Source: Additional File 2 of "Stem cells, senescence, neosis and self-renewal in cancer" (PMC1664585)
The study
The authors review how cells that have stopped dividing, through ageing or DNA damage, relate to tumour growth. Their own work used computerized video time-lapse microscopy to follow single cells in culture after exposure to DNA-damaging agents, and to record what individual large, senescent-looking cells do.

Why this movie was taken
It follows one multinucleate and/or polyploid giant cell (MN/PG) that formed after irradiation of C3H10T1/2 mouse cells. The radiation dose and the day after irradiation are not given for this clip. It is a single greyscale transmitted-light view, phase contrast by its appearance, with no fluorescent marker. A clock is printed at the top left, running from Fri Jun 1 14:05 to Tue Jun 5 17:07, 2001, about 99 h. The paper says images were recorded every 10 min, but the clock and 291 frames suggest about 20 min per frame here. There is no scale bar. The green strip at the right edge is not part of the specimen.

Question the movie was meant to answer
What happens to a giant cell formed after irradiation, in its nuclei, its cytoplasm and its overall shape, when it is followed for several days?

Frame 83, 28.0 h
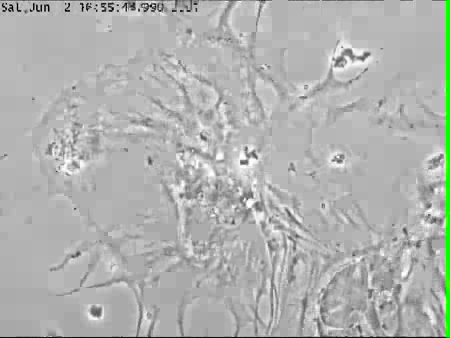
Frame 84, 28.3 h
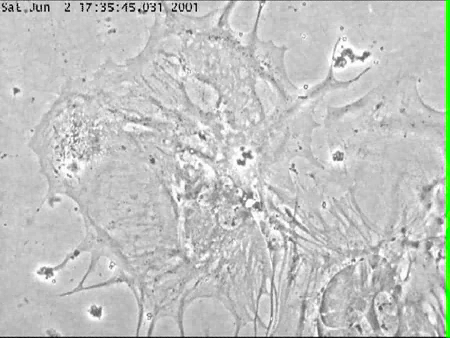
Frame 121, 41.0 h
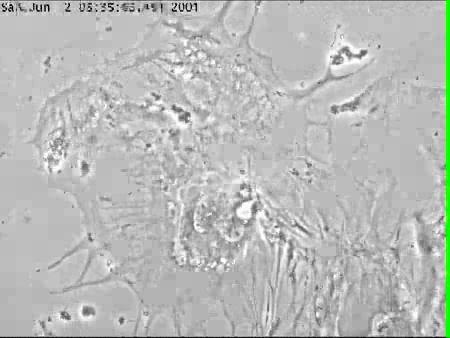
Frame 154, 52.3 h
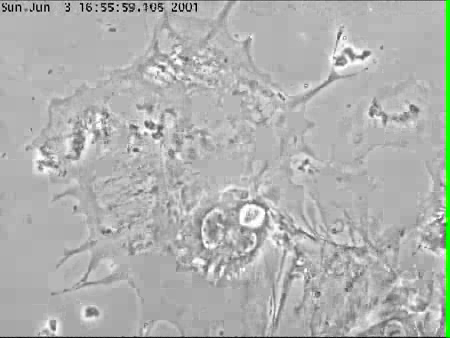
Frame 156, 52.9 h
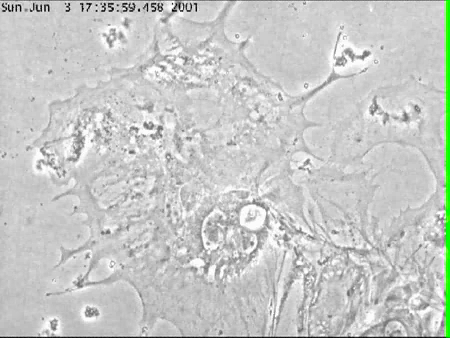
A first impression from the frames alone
One juxtanuclear site repeatedly swells and empties a large bright compartment over days. The bright body enlarges to about 50 h, shrinks slowly after 56 h to a teardrop, swells again after 74.5 h to about half the width of the nuclear cluster, loses roughly 40% of its area within one frame interval after 80.6 h, and is gone by about 83.3 h. A smaller bright body then grows near the same place until about 94 h and shrinks. Cultured fibroblasts are not known for a large compartment that cycles at a fixed place beside the nucleus. The two loss modes differ, one slow and one abrupt, so digestion or fluid export and rupture or exocytosis may both occur. The site could be a perinuclear endolysosomal hub or a mechanically weak spot. A rounded or engulfed cell fragment remains possible, because dark material is visible inside at 52.9 h.

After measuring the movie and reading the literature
Giant irradiated cell swells and empties a vacuole
In one irradiated giant mouse cell, a bright bubble-like compartment beside the nuclei grew, lost about half its area, swelled again and then vanished; it is probably a fluid vacuole, but the film cannot show that it lies inside the cell.

What this film cannot tell comes first. It is one phase-contrast plane of one cell, without a fluid tracer or membrane marker, so whether the bright compartment lies inside the cell was not testable, nor was why it filled and emptied.

What is seen: in this one giant cell a bright, rounded body beside the nuclei changes size greatly. Traced in frames 84-243, its area rises from about 60 to 580 px^2, falls to about 260, rises to about 800, then drops and disappears. The changes outlast the codec's brightness jumps. Growth is stepwise: a second bright body joins at frames 106-118, and another lobe appears and joins at 121-129.

The first reading needs narrowing. The first loss is mostly fast, about 45% between frames 168 and 173, and incomplete. Regrowth starts before 74.5 h, and its rapid phase follows about 2.8 unfilmed hours, so handling may have contributed. The final loss is -34% at 237-238, partly the loss of a tail that the tracer included unevenly, then fading by 244-246. The third body forms 10-20 px away and drifts, so reuse of one site is not shown. That leaves one re-swelling in one cell.

A fluid vacuole is the best reading, about 55% (inference). The dark ring around the bright rim is much stronger than around windows in the thin lamella, and a free sphere in S5 lacks it. Against this, thick cytoplasm around a hole could give the same ring, the centre of the large body is often near background, the outline is at times angular and pinned at the ridges, and a ridge-bounded pocket lay there earlier. A gap or pocket therefore keeps about 25%. Dark contents and debris keep an engulfed fragment possible.

Of five other movies, one, the authors' irradiated giant in S1, has a similar juxtanuclear body that disappears; none shows refilling. Three were seen only as overview sheets, and there is no unirradiated control, so no link to irradiation or senescence can be drawn.

The source paper captions the clip 'neotic catastrophe'; the passages found do not mention the body, and its figure is a scheme. The nearest paper opened, PMC7948989, already reports vacuoles of macropinocytic origin in DNA-damaged senescent cells, and PMC11542918 giant vacuoles built by fusion. What remains new is a several-day size record of one body in one cell: a modest new case of a familiar thing.

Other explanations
1. Gap, fenestration or extracellular pocket between cell body and ridges: about 25%. For: triangular, teardrop and tailed shapes at the ridge base, near-background centre; windows open in this cell and in S1; an angular grey pocket lay at nearly the same place at frames 24-48. Against: small round bright start, bulging outline, round bodies by the nuclei in S1.
2. Engulfed or overlying cell fragment: about 12%. For: dark material inside at 156-168, a core at 238-243, debris at the site around 78-88. Against: no fragment seen entering; re-swelling is not expected of simple digestion.
3. Neotic bud, cytoplast or nuclear blister: about 5%. For: position by the nuclei and the authors' caption. Against: no nucleoli seen, no daughter released.
4. Handling or medium change driving the fast second swelling: about 35% as a contributor, compatible with any of these. For: the fast phase follows the unfilmed 2.8 h. Against: slow regrowth preceded it; no handling is documented.
5. Codec or brightness artefact alone: under 3%.

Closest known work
Nearest opened: PMC7948989. It says vacuole formation in senescent cells has been known since the 1970s, and that etoposide- or bleomycin-treated U2OS cells form vacuoles, dextran-positive and LY6D-dependent in the etoposide test. Same: DNA-damage senescence with visible vacuoles. Differs: drug, tumour cells, populations; no multi-day size trace of one vacuole in the passages read.
PMC11542918 (opened): vacuoles enlarge and merge into one giant vacuole. Same: growth by fusion. Differs: suspended mammary epithelial cells with actin drugs; adherent cells did not form it.
Not opened, opening lines only: PMC10669708 and PMC9632905, engulfing senescent tumour cells, in the first with a massive, persisting vacuole; PMC9944300, giant vacuoles as inverse blebs; PMC10803372 and PMC8610251, reversible or coalescing endolysosomal swelling; PMC8334289, irradiated giants and neosis.
Left as new: only a several-day size record of one such body in one irradiated giant fibroblast.

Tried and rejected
Fixed-threshold segmentation failed with brightness shifts and ridge halos and could not follow the third body; replaced by edge tracing. Optical-sign controls: contours at window 187, S1 frame 16, S5 frames 341 and 221 missed their targets or spilled over and were not used. Centre brightness as vacuole-versus-hole test: indecisive, and if anything leaning to a hole. Regular cycling: rejected, two unequal losses only. Slow versus abrupt loss: weakened, as the first loss was mostly within 2 h. Fixed site for the third body: not supported closely. Repeat of re-swelling: 0 of 5 movies. Literature searches found no single-vacuole cycle in an irradiated giant fibroblast; title and abstract search cannot prove absence.

